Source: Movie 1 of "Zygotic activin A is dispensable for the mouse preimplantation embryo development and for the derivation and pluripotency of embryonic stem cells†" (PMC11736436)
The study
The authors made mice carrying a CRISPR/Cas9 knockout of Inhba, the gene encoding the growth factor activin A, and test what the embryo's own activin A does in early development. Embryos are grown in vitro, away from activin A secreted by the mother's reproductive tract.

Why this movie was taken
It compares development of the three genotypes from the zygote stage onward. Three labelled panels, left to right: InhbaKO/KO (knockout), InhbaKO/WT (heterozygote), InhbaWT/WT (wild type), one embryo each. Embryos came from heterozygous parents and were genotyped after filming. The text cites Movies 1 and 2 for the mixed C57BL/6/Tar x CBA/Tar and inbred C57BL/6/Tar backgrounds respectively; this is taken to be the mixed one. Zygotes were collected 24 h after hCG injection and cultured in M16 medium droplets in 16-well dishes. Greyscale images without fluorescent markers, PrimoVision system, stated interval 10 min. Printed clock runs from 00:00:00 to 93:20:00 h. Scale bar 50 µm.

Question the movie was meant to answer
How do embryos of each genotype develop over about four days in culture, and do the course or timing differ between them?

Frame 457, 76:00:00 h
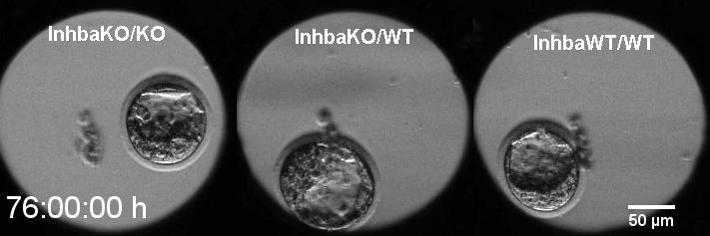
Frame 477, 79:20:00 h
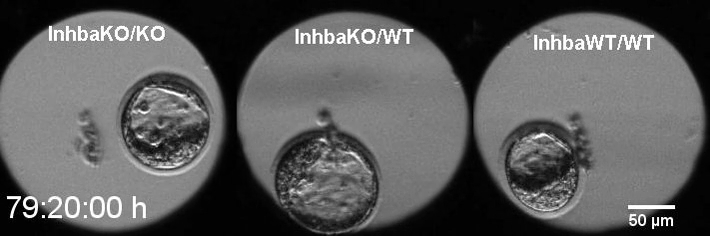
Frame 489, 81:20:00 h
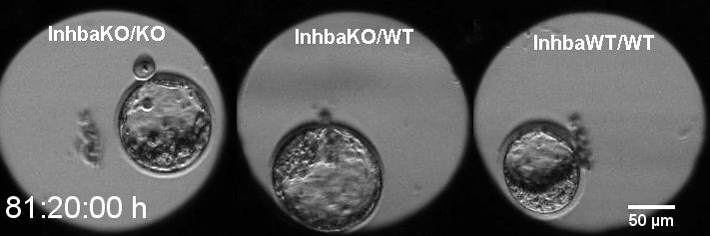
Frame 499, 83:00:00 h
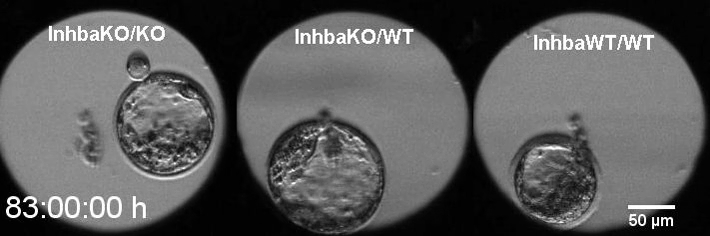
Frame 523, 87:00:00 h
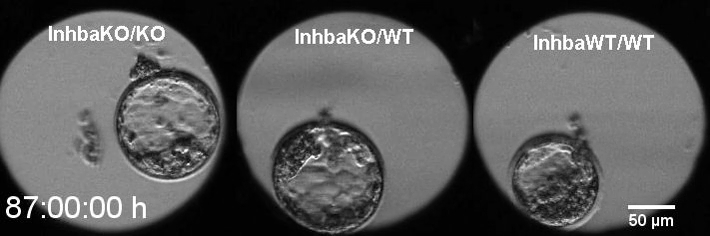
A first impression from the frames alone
Cell material passes a local zona gap and dies without deflating the blastocyst. Seen: a notch in the zona (79:30), then a smooth body outside it at the same place (79:40). It grows to about 20 µm by 80:00, sits next to the zona for hours, and by 85:20 is dark and fragmented. The blastocyst keeps enlarging. Established: hatching normally continues as a herniating trophectoderm, and blastocysts often shrink when their seal fails. Inference: one cell or an anucleate piece was squeezed out and pinched off while the epithelium stayed sealed, resembling apical extrusion more than hatching. A polar body or an earlier excluded cell expelled from the perivitelline space is a real alternative and would also explain why the blastocyst did not deflate. A genotype link is unsupported with one embryo.

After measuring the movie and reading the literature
Blastocyst twice pushes material through one spot
In one of six filmed mouse embryos, a rounded blob came out through one spot in the shell, swelled and broke up over several hours, and a second smaller blob came out of the same spot about eight hours later, while the embryo went on expanding; it looks like a stalled first attempt at hatching.

What would settle this, a label for membrane, nucleus, death or zona, does not exist in the movie. The source of the material, its separation and its death are therefore inferred.

A blastocyst hatches by pushing its outer epithelium, the trophectoderm, through a widening break in the zona. In one of six filmed embryos, the Movie 1 knockout, something smaller happens. At 79:30 a thin dark streak crosses the zona opposite the dense cells; local contrast rises modestly to 38, against 21-29 before and at most 17 in control zona. One frame later a dark bud about 15 µm across stands on it. It swells to roughly 20 µm by 80:00 and 24-27 µm by 83:10. A flat lobe spreads from it along the zona for about half an hour and goes. The body clears, darkens, and fragments from 84:10 to 85:20. The first reader's description is confirmed.

A second event was missed. At 87:30 a new bud emerges from the same point, sends out a similar lobe, rounds to about 15 µm and ends as a granular clump. Two emergences argue against one polar body and against drifting debris. The only perivitelline body visible late lies opposite the exit, but the polar body is lost from view early and cannot be excluded.

The blastocyst grew overall, 109.6 to 118.6 µm across frames 478-500. A later shrinkage of about 4% is detected by the same mask. Chords measured beside the exit show single-frame falls of up to 2.3 µm, which I could not separate from jitter. So lasting shrinkage above about 2% is excluded; a brief leak is not, and an unbroken seal is not shown.

The best reading, about 65%, is stalled focal hatching: trophectoderm material herniates through a narrow pore and breaks up outside. 'Pinched off' and 'apical extrusion' go beyond the images, because the body stays at the pore.

No similar body was seen in the other five embryos, two of them partly hidden. One of two knockouts against none of four controls says nothing about genotype, and Figure 2 shows no difference in hatching time. Neither the text passages, Figure 3, nor Figures S1-S2 show the event.

The kind of event is known. Embryos with a drilled 5 µm hole let out a few trophectoderm cells, stop, and go on expanding (PMC5911372); small holes also trap blastocysts (PMC3606362). What is left is the break-up outside and the repeat at one point, in one embryo. Labelled littermates in numbers would decide whether cells or blebs are lost.

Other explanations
1. Polar body or another small perivitelline body expelled: about 18%. For: a polar body lies top right at the start and upper left at frames 150-192, the quadrant of the later exit, and is then lost from view. Against: two separate buds; the only free perivitelline body seen late is at the bottom, opposite the exit (frames 360-441); the first body reaches about 24-27 µm, though swelling could explain that. Polar-body size was not measured reliably, and two such bodies, one per bud, are not excluded.

2. Dead or excluded cell cleared through the pore: about 12%. The dark ball near the exit (457-492) stays inside during emergence, so it is not that one. A ring-like body in the trophectoderm at 505-519 coincides with fragmentation outside, but no transfer is seen.

3. Debris drifting in: under 3%. It grows in place, twice, at one point.

4. Focus, splice or compression artefact: under 2%. No repeated frames; persists more than 80 frames.

5. Effect of activin A loss: not testable. 1 of 2 knockouts, 0 of 2 heterozygotes and 0 of 2 wild types; the paper finds no difference in hatching time.

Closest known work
PMC5911372 (opened), the nearest. Mouse parthenogenetic embryos with a drilled ~5 µm zona hole: some trophectoderm cells came out at 96 h, did not keep emerging, and the blastocyst expanded on and hatched elsewhere. It also proposes that fertilised embryos start hatching from sperm-made gaps. Same: material leaves a small pore, stops, expansion continues. Left as new: an embryo with no reported drilling, swelling and break-up of the material outside, and a second bud at the same point, in one embryo. Hatching elsewhere was not seen here. Its movies were not viewed, so break-up outside could be visible there.

PMC3606362 (opened): 10 µm openings give earlier hatching but more trapped blastocysts; passages read do not mention material dying outside.

PMC11839805 (opened): 15.6% of mouse blastocysts hatch opposite the inner cell mass, so the site is less common but known.

PMC5383253 (opened): figure-of-eight hatching and small openings; both halves stay living epithelium.

PMC8564066 (opened): 10 µm piezo hole improves hatching; no such body in passages read.

PMC10310642 (opened): human blastocysts leave abnormal cells or debris inside the zona, not through it.

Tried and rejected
Edge fits of the polar body, bottom perivitelline body and zygote locked onto wrong contours (overlays), so sizes for them are dropped and no volume comparison is claimed. A zona-ring profile failed to run and was replaced by a local top-hat. Chords beside the exit were added to test deflation; they showed brief falls of up to 2.3 µm that I could not separate from jitter, so the claim was narrowed to 'no lasting shrinkage above about 2%'. Body volume was not used to count cells. Movie 2's knockout has a dark bump near frames 500-520 that stays inside the zona. Genotype link dropped.

